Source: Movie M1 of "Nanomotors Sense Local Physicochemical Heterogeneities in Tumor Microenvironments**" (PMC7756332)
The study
The authors use helical silica nanomotors with embedded iron, steered by a rotating magnetic field, as active probes of the extracellular matrix around human breast cells cultured in 3D in reconstituted basement membrane. They compare cancerous and non-cancerous lines.

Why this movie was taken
It belongs to the basic single-culture experiments. If it is M1, the cells are MDA-MB-231, a metastatic, triple-negative breast cancer line, and the nanomotor is uncoated. It is a single greyscale transmitted-light view with no visible fluorescent marker. The field of view differs between the first and last frames. A black arrow is visible in the last frame; there are no text labels, clock or scale bar. Frame interval, scale and the field used for this movie are not given; field strengths in the study were 50 to 250 gauss.

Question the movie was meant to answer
How does a magnetically driven nanomotor move in the matrix as it is steered towards a cell?

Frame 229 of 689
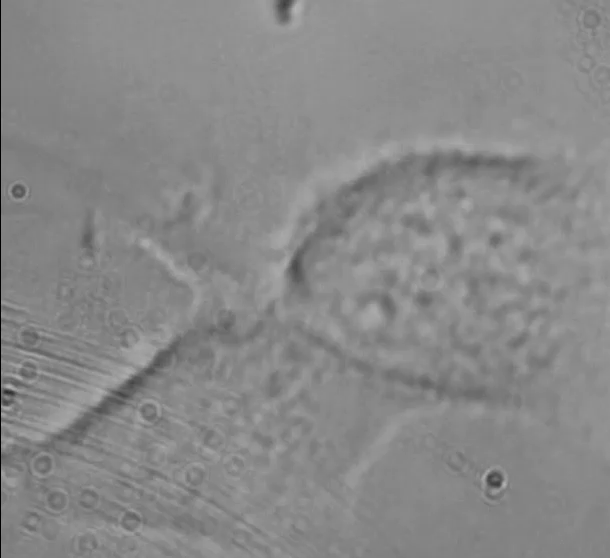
The system is a pair of MDA-MB-231 cells, a metastatic breast cancer line named on the movie's title card, and the matrix around them. Reconstituted basement membrane is a soft mesh of mainly laminin and collagen IV. Cells grip it through integrins, pull on it with actomyosin, and can remodel it with secreted matrix proteins, glycans and proteases, so the matrix next to a cell may differ from the bulk in pore size, stiffness, charge and stickiness. The helical motor, driven here at 200 gauss and 5 Hz according to the card, tests this locally: a rotating field turns it, and its screw shape converts rotation into forward motion. The card announces adhesion near a cancer cell; that is the authors' reading, which the movie has still to support.

At this point a large cell bulges into the matrix, its rounded margin intact and its cytoplasm packed with granules, probably vesicles and organelles. A neighbouring granular cell meets it at a narrow junction; it has a long, nearly straight edge, which suggests tension, and a thin, kinked process that reaches into the gel from near the junction. The slim rod in the gel beyond the tip of that process is the best candidate for the motor, although one frame cannot show motion. The parallel striations beside the straight edge run on across the cell, so they are more likely an optical pattern than strained matrix.

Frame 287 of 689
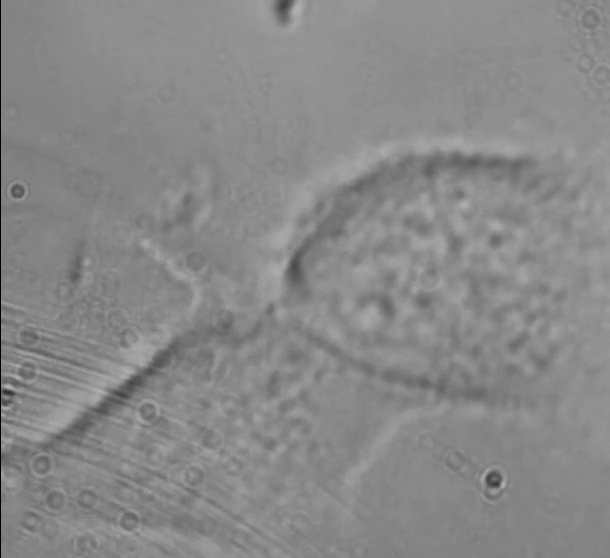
The matrix first resists and then lets the motor through. Until about frame 255–260 the slim rod makes no net headway, yet it already rocks by 10–20° to either side, so the magnetic torque is reaching it. It then advances nearly a body length, roughly along its own long axis, toward the neighbouring cell's straight edge, still rocking. Lengthwise travel with a regular wobble fits a helix precessing as it screws through the laminin–collagen IV mesh. Bulk flow is unlikely, because the dark body above the cells and the round body near the neighbour's process do not travel with it.

Because the rod rocks during the pause, the drive was probably not simply off. Local resistance, weak adhesion or a field axis not yet set for forward motion could each hold it; the later advance argues against permanent sticking. The cells keep their margins and granule pattern and show no clear response over this interval.

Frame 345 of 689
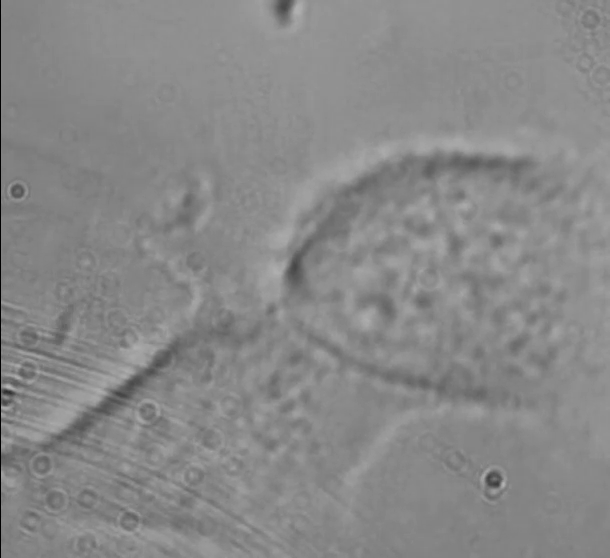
The matrix now yields steadily to the motor. The motor advances about one and a half body lengths toward the neighbouring cell's straight edge at nearly the same rate as in the later part of the previous interval. Its small forward and backward jitter is no larger than its wobble, so no separate grips and releases can be told apart. Any adhesion to the laminin–collagen IV mesh here is weak enough for the magnetic torque to overcome.

The rod keeps rocking about a nearly constant mean direction. A helix precessing as it turns would do this, with small steering corrections or deflection by uneven pores as alternatives; the frames sample too coarsely to count rotations at 5 Hz.

It shows no slowing yet, so there is no sign of a stickier or stiffer zone at this distance from the cell. Both cells keep their margins, so any deformation of the matrix stays local and unseen. The neighbour's process is fading gradually, probably because the focus is drifting.

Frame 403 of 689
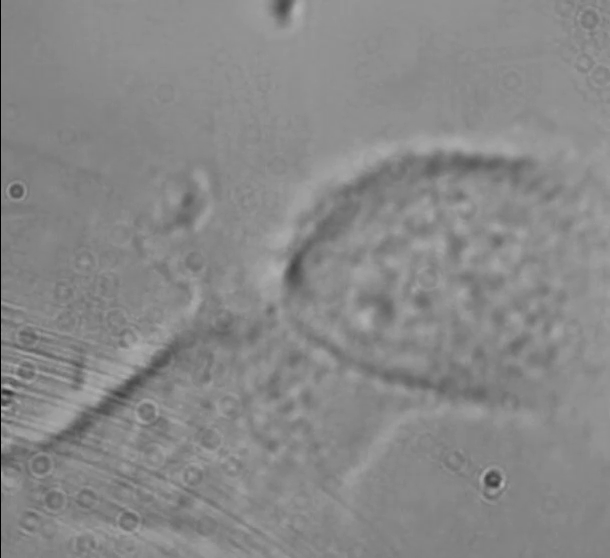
The motor's advance ends in this interval. It keeps nearly the earlier steady rate at first, eases slightly after about frame 375, then halts at about frame 397, having covered a little over one body length. Its leading end stops roughly half a body length short of the neighbouring cell's straight edge.

The rod still rocks up to and after the halt, so the drive was probably still on while forward motion stopped. That favours local resistance: tighter or stickier laminin–collagen IV mesh near the cell, or contact with a surface. In the authors' third movie, a motor they label adhered likewise rocks without advancing. A deliberate change of field axis could also stop the travel, and the halt is still too short to establish adhesion.

The motor crosses the striations without being channelled along them, and they continue across the cell, as expected of an optical pattern. Neither cell visibly responds: the margins hold, and the process beside the junction has faded with focus rather than visibly retracted.

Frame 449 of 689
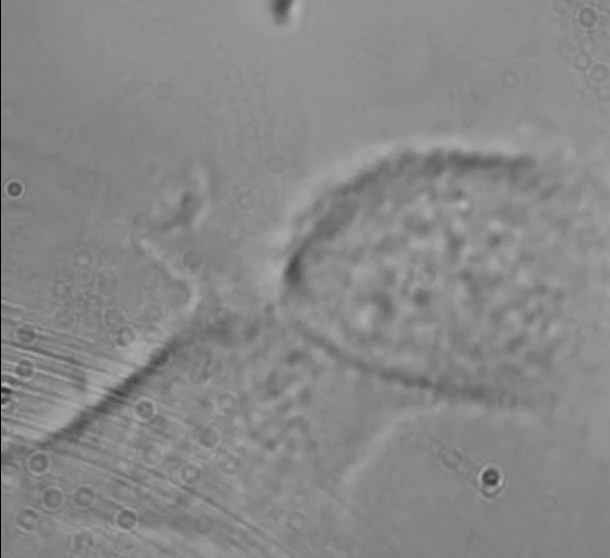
The matrix no longer lets the motor forward, although the motor can still turn. Its centre gains only about a fifth of a body length, part of it shared with a small field shift. The rod goes on rocking near its old axis until about frame 419, which suggests that the drive was still acting. By about frame 427 it has swung by roughly 30°, bringing its leading end toward the neighbouring cell, and it then stays tilted with little rocking. Its outline shortens and fades with the swing, so the helix has probably also pitched out of the focal plane, through steering or deflection by the mesh.

A motor that turns but does not advance could be held near its front by tighter or stickier laminin–collagen IV, or could simply be re-aimed with little thrust. The stop is by now far longer than any wobble, so adhesion has become more plausible, though not proved.

The neighbour's thin, kinked process becomes clear again at the end, looking much as it did at frame 229, while nearby structures change contrast. Refocusing therefore revealed it, rather than new growth. Both cell margins otherwise hold, with no visible response to the motor.

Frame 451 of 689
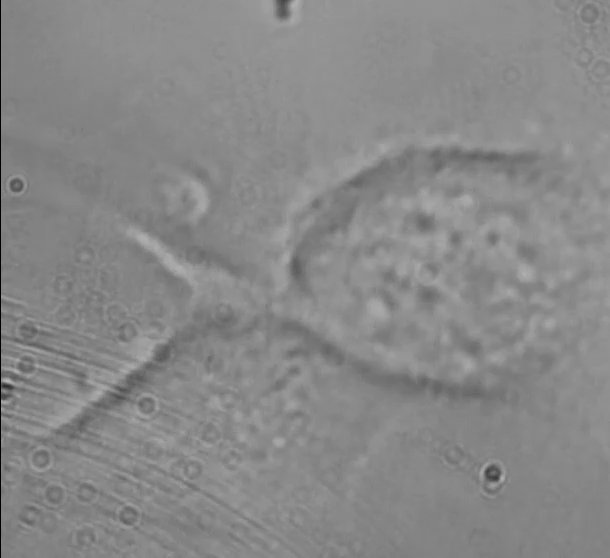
The cells have probably not remodelled in this two-frame step. The view seems to have jumped to another focal plane, perhaps across a cut. The process at the neighbouring cell's upper corner now looks thicker and straighter, the large cell's upper margin looks flatter, and its granules form a new pattern. Actin-driven extension or vesicle transport would be unlikely to change all of these at once, and the round body beside the process also changes contrast, as expected from refocusing. A hidden time gap could still conceal real change.

The new plane does strengthen the case for a true cell process: it joins the corner where the two cells meet and probably helps anchor them in the laminin–collagen IV mesh.

The striations stay equally sharp while the cells change focus, so they more likely lie in the optical path than in the substrate or matrix, and say nothing about strain. The motor remains faintly visible against them as a short, tilted body at nearly its previous place beside the neighbour's edge, so it has not escaped.

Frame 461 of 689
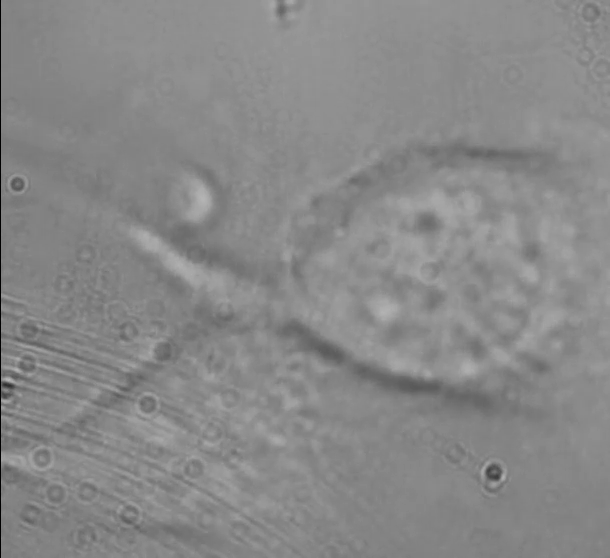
The cells probably hold still here while the focus moves through them, showing how they are arranged in depth. The neighbouring cell's straight edge fades just as its process broadens toward the junction and the large cell's lower margin strengthens. Most of this happens by frame 453, partly reverses by frame 459, then returns. Protrusion or actomyosin contraction would be unlikely to switch back and forth so synchronously across both cells, while refocusing would. The process and the straight edge therefore probably lie at different depths, so the neighbour grips the laminin–collagen IV mesh in three dimensions. A large dark spot inside the large cell persists, perhaps a nucleolus or big vesicle, while finer granules come and go, so vesicle transport cannot be judged.

A faint mark beside the straight edge, possibly the motor, disappears as that edge blurs. This would fit a motor near the edge's depth, but its loss is not evidence of travel, and adhesion remains untested. The round body near the process sharpens without moving; it could be a bleb or cell fragment.

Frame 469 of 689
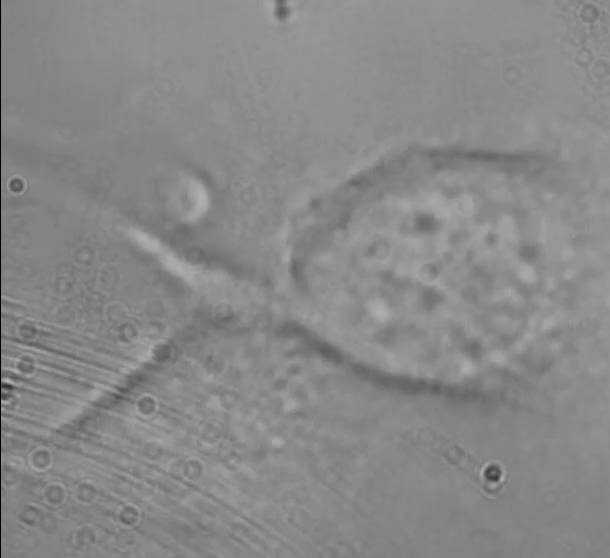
The cells show no clear active response; what changes is mainly the depth being imaged. The neighbouring cell's straight edge fades further by frame 464 while its process broadens, then by frame 469 the edge sharpens and the process narrows. The large cell's upper margin fades and returns at the same time. Such a rapid, reversible change in both cells fits refocusing better than actin-driven protrusion or actomyosin contraction.

The edge and process are now both clear, so if they lie at different depths, as suggested earlier, the separation is probably small. They look like two sides of one tapering cell corner, probably held in tension by integrin grip on the laminin–collagen IV mesh.

The large cell now shows a smoother rim around its granular interior. This could be organelle-poor cortical cytoplasm, or the interior could include a large nucleus, with the persistent dark spot as a nucleolus.

The motor is hidden while the edge is blurred. A faint, short dark mark beside the refocused edge at frame 469 is probably its return, close to where it was last seen, so it has not travelled far. Its angle is still too indistinct to tell whether it has turned.

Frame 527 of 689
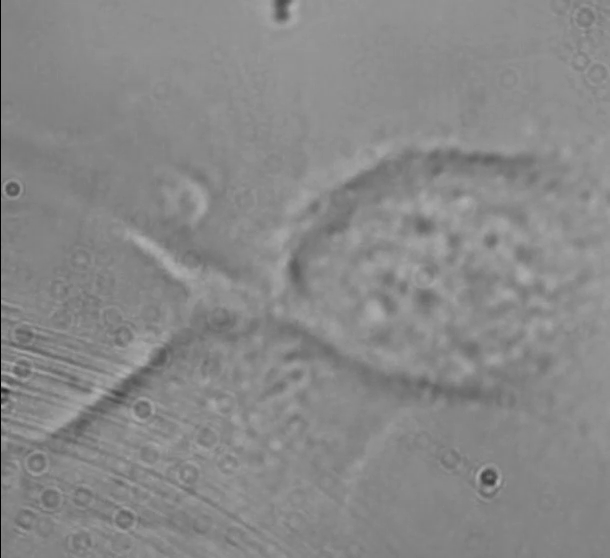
The motor is now lodged beside the neighbouring cell. As focus sharpens by about frame 471 it comes into view through the striations, lying about 45° from its frame 451 angle, so it turned toward the cell while the edge was blurred. Its centre lies only about a quarter of a body length from where it halted. Wherever it can be seen from then to frame 527, its leading end stays within a few hundredths of a body length and its angle within about 2°. The rocking seen during travel has gone. Firm adhesion to laminin–collagen IV altered by the cell, trapping in tight pores, or a field switched off would each look like this. The driven but adhered motor in the authors' third movie keeps rocking, so stillness alone does not prove a grip.

The cells hold their shape and contacts, with no visible response. By frame 479 finer granules are clear in the large cell and elongated ones in the neighbour, perhaps mitochondria or vesicles near the junction; they keep their arrangement, so no organelle transport is resolved. A faint curved edge below the large cell is probably the neighbour's far margin, making it a thin, spread body held between integrin adhesions.

Near frame 498 the round specks and striations shift together relative to the cells, then return, supporting an optical-path origin, while the motor stays with the cells.

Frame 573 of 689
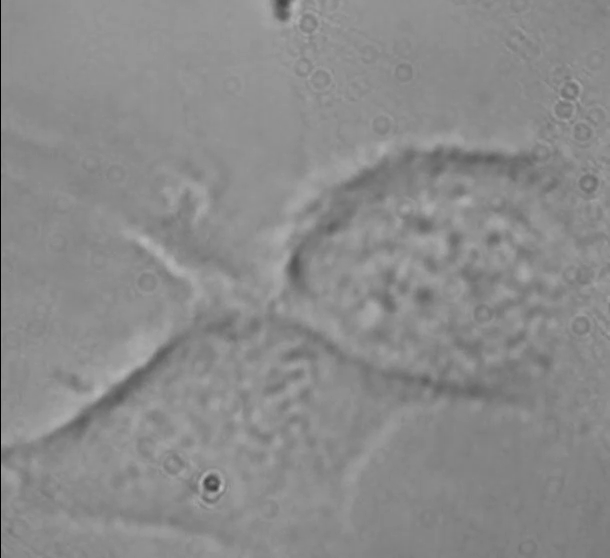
The motor stays where it was, close to the neighbouring cell, and is now seen clearly: once the sample is moved clear of the striations, by about frame 541, it shows three dark lobes along its length, as expected of a helix seen from the side. It keeps the place and angle it already had beneath the pattern, to within a few per cent of its length and about 2°, and it moves with the cells when the sample is shifted. It does not rock, and its lobes keep their spacing, so it is not visibly rotating. Firm adhesion to altered laminin–collagen IV mesh, trapping in tight pores, or no drive would each explain this. The authors' title favours adhesion, but the state of the field here is not shown.

At frame 535 the cells smear while the specks and striations stay sharp, confirming that the sample itself moved and that the pattern lies in the optical path. Without it, the neighbour proves to be a broad cell tapering to a far corner, with a second margin below. Such corners are probably integrin-anchored and under actomyosin tension. The "straight" edge is in fact gently curved. Neither cell visibly responds; the round body's altered outline may reflect focus.

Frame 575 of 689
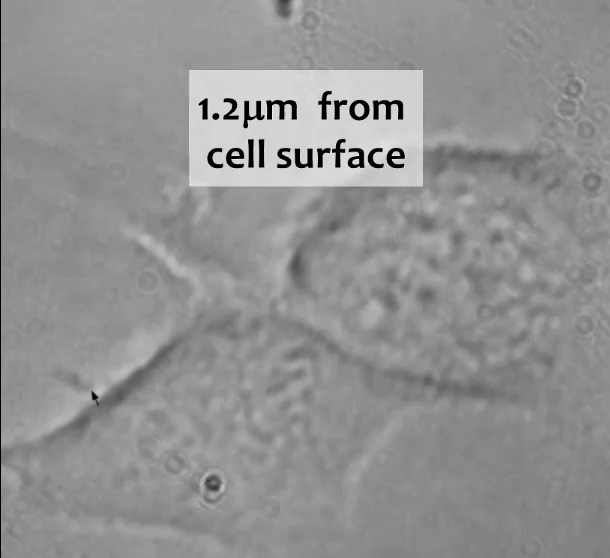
The motor remains beside the neighbouring cell, and neither cell visibly responds. The authors' arrow now points to its cell-facing end, with a label giving 1.2 µm from the cell surface, which confirms it as the steered motor. Taking the visible gap as that distance makes the motor roughly 3 to 4 µm long and the large cell's visible body roughly 20 to 30 µm across, plausible sizes for a helical motor and a spread epithelial cell. On the same scale the motor travelled roughly 10 µm through the gel before it halted.

The gap matters biologically. If the motor is stuck, as the authors' title says, the grip probably comes from pericellular matrix rather than direct contact with the plasma membrane. In other systems, cells alter this zone with secreted laminin, proteases and charged glycans; sialylated, negatively charged glycans, for example, are commonly raised on cancer cells [PMC11611868]. Such changes could tighten pores or bind silica. Thin filopodia or a long glycocalyx, unresolved here, might also reach it. The label gives position, not the state of the drive, so the two-frame step adds no new test of adhesion.

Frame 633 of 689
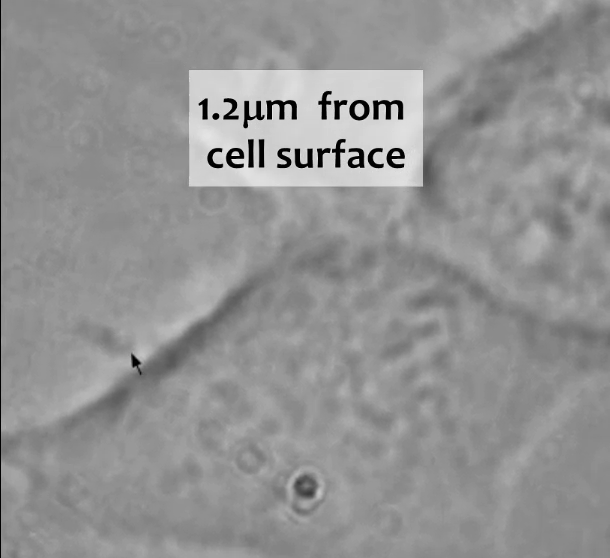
The cells and motor show no biological change here. The cells, their granules, the motor, the arrow and even the optical-path specks enlarge together about 1.4-fold, so this is very probably a still image being magnified. The motor's constant place therefore adds no evidence that the matrix is holding it.

The closer view does show the geometry better. The motor's long axis meets the neighbouring cell's edge at about 60°, with a narrow gap remaining. It did not arrive along this line: it travelled through the laminin–collagen IV mesh on a different heading, halted, and then turned almost on the spot to face the cell. The membrane facing it is not visibly dented or drawn outward, and no process bridges the gap. If the motor is stuck, this favours a hold in pericellular matrix, although fine filopodia or glycocalyx would be unresolved. Showing that it cannot be driven away would still need a driven test.

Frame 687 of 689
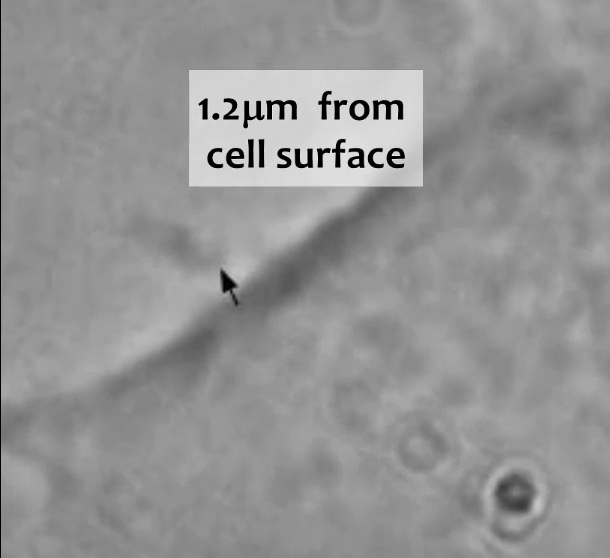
The cells and motor show no new biological behaviour. The whole scene, including the arrow and the optical-path specks, keeps enlarging in proportion, by about another 1.7-fold, so this is still very probably a magnified still image.

The motor ends pointing into the neighbouring cell's margin, darkest near its middle and fainter toward both ends, so its shading gives no sign of which end lies deeper. The bright fringe along the cell makes the exact membrane position uncertain, which limits any size taken from the labelled 1.2 µm gap to roughly 3 to 4 µm for the motor's length. The margin opposite the tip looks paler, but this was already so at frame 633, so it is not evidence of a response.

Overall, the laminin–collagen IV mesh let a steered motor approach at a steady pace, then stopped it close to the cell, where it turned and came to rest about a micrometre away. Pericellular matrix altered by the cell is a likely reason, and the authors call it adhesion, but no attempt to pull the motor free is shown.

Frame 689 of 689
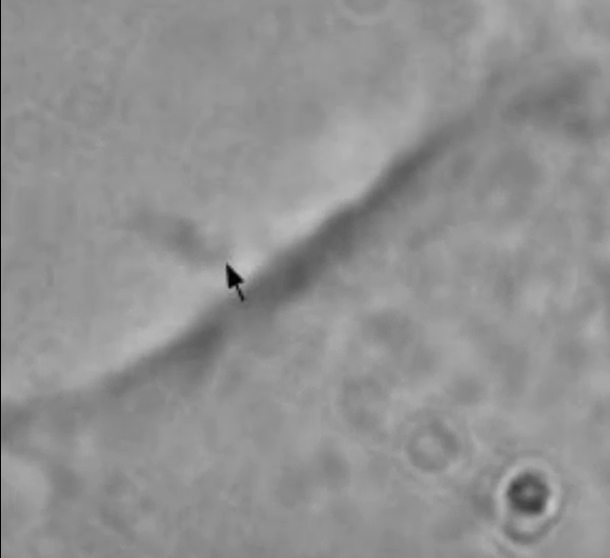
The cells and motor show no new behaviour: motor, cell margin and specks all shift together in a small further magnification, so this is very probably still a frozen image.

With the distance label gone, the neighbouring cell's margin can be followed without a break from the zone facing the motor toward its tapering corner. It undulates gently, with no protrusion reaching toward the motor and no local indentation. A smooth, extended edge like this is consistent with cortical actomyosin tension between integrin-anchored ends, though neither is imaged here.

The movie therefore ends with a motor that crossed laminin–collagen IV mesh steadily, halted near a cancer cell while still rocking, turned toward it and came to rest about a micrometre from its surface. The cell did not visibly respond. A halt under continued rocking supports the authors' reading that the matrix near the cell holds the motor; it is not proof, because the field record and a driven attempt to free the motor are not shown.

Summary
Two touching MDA-MB-231 cells (named on the title card) sit in a laminin–collagen IV mesh, which they probably grip through integrins and hold under actomyosin tension. A rotating field, given as 200 gauss and 5 Hz, turns a helical motor so that it screws through this mesh. The motor rocks in place until about frame 255–260, then advances at a nearly constant rate, still rocking, for about three and a half to four body lengths. It halts at about frame 397, roughly half a body length from the neighbouring cell, and keeps rocking to about frame 419. It swings by about 30° by frame 427, and turns further toward the cell while refocusing hides it (frames 453–469). From about frame 471 to 573 its place and angle are fixed and it no longer rocks. The authors' label at frame 575 puts it 1.2 µm from the cell surface. After that, the movie very probably magnifies a still image. Neither cell visibly responds. The neighbour's slender process is already present at frame 229, fades by 403 and returns by 469, so refocusing explains its apparent changes better than growth.

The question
The movie answers most of this. A motor can be driven lengthwise through the matrix at a steady pace to within a few micrometres of a cancer cell (frames 260–397). It then stops advancing while its rocking suggests that the drive is still on (397–419), turns almost on the spot, and ends still (471–573). The halt under continued rocking supports the authors' title, adhesion near a cancer cell, better than a simple pause in the drive. It is not proof: a changed field axis could stop it too, and the later stillness could mean firm adhesion, tight pores or no drive. The authors' other movies help. In the HMLE movie a motor reaches a rounded cell cluster and keeps travelling along its border, but at 50 gauss, so the conditions differ. In the third movie an uncoated motor near an MDA-MB-231 cell, labelled adhered, rocks by about 20° either way without travelling, while a coated one moves on in the same field.

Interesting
First, the motor stops abruptly after a steady approach (frames 397–419), with only slight slowing beforehand. This suggests a local boundary or sticking point in the matrix rather than a gradual stiffening (moderate confidence in the pattern, low in the cause). Repeated approaches at constant field, with recorded motor rotation and labelled laminin, would test it.

Second, the motor ends about 1.2 µm from the cell, with no visible dent or bridging process (frames 471–575). A glycan-rich or remodelled pericellular layer might hold it there; negatively charged, sialylated glycans are commonly raised on cancer cells (PMC11611868). The gap is well supported by the label, but the cause is a guess. Constant-drive approaches and withdrawals before and after sialidase, other glycan-digesting enzymes or protease inhibitors would test it, with motors parked in bulk matrix as controls.

Third, the motor rocks while it travels and just after it halts, but not once it has turned (frames 471–573). A tighter hold or a field switched off would both do this (low confidence in either). Showing the field trace, or reversing the field on the parked motor, would separate them.

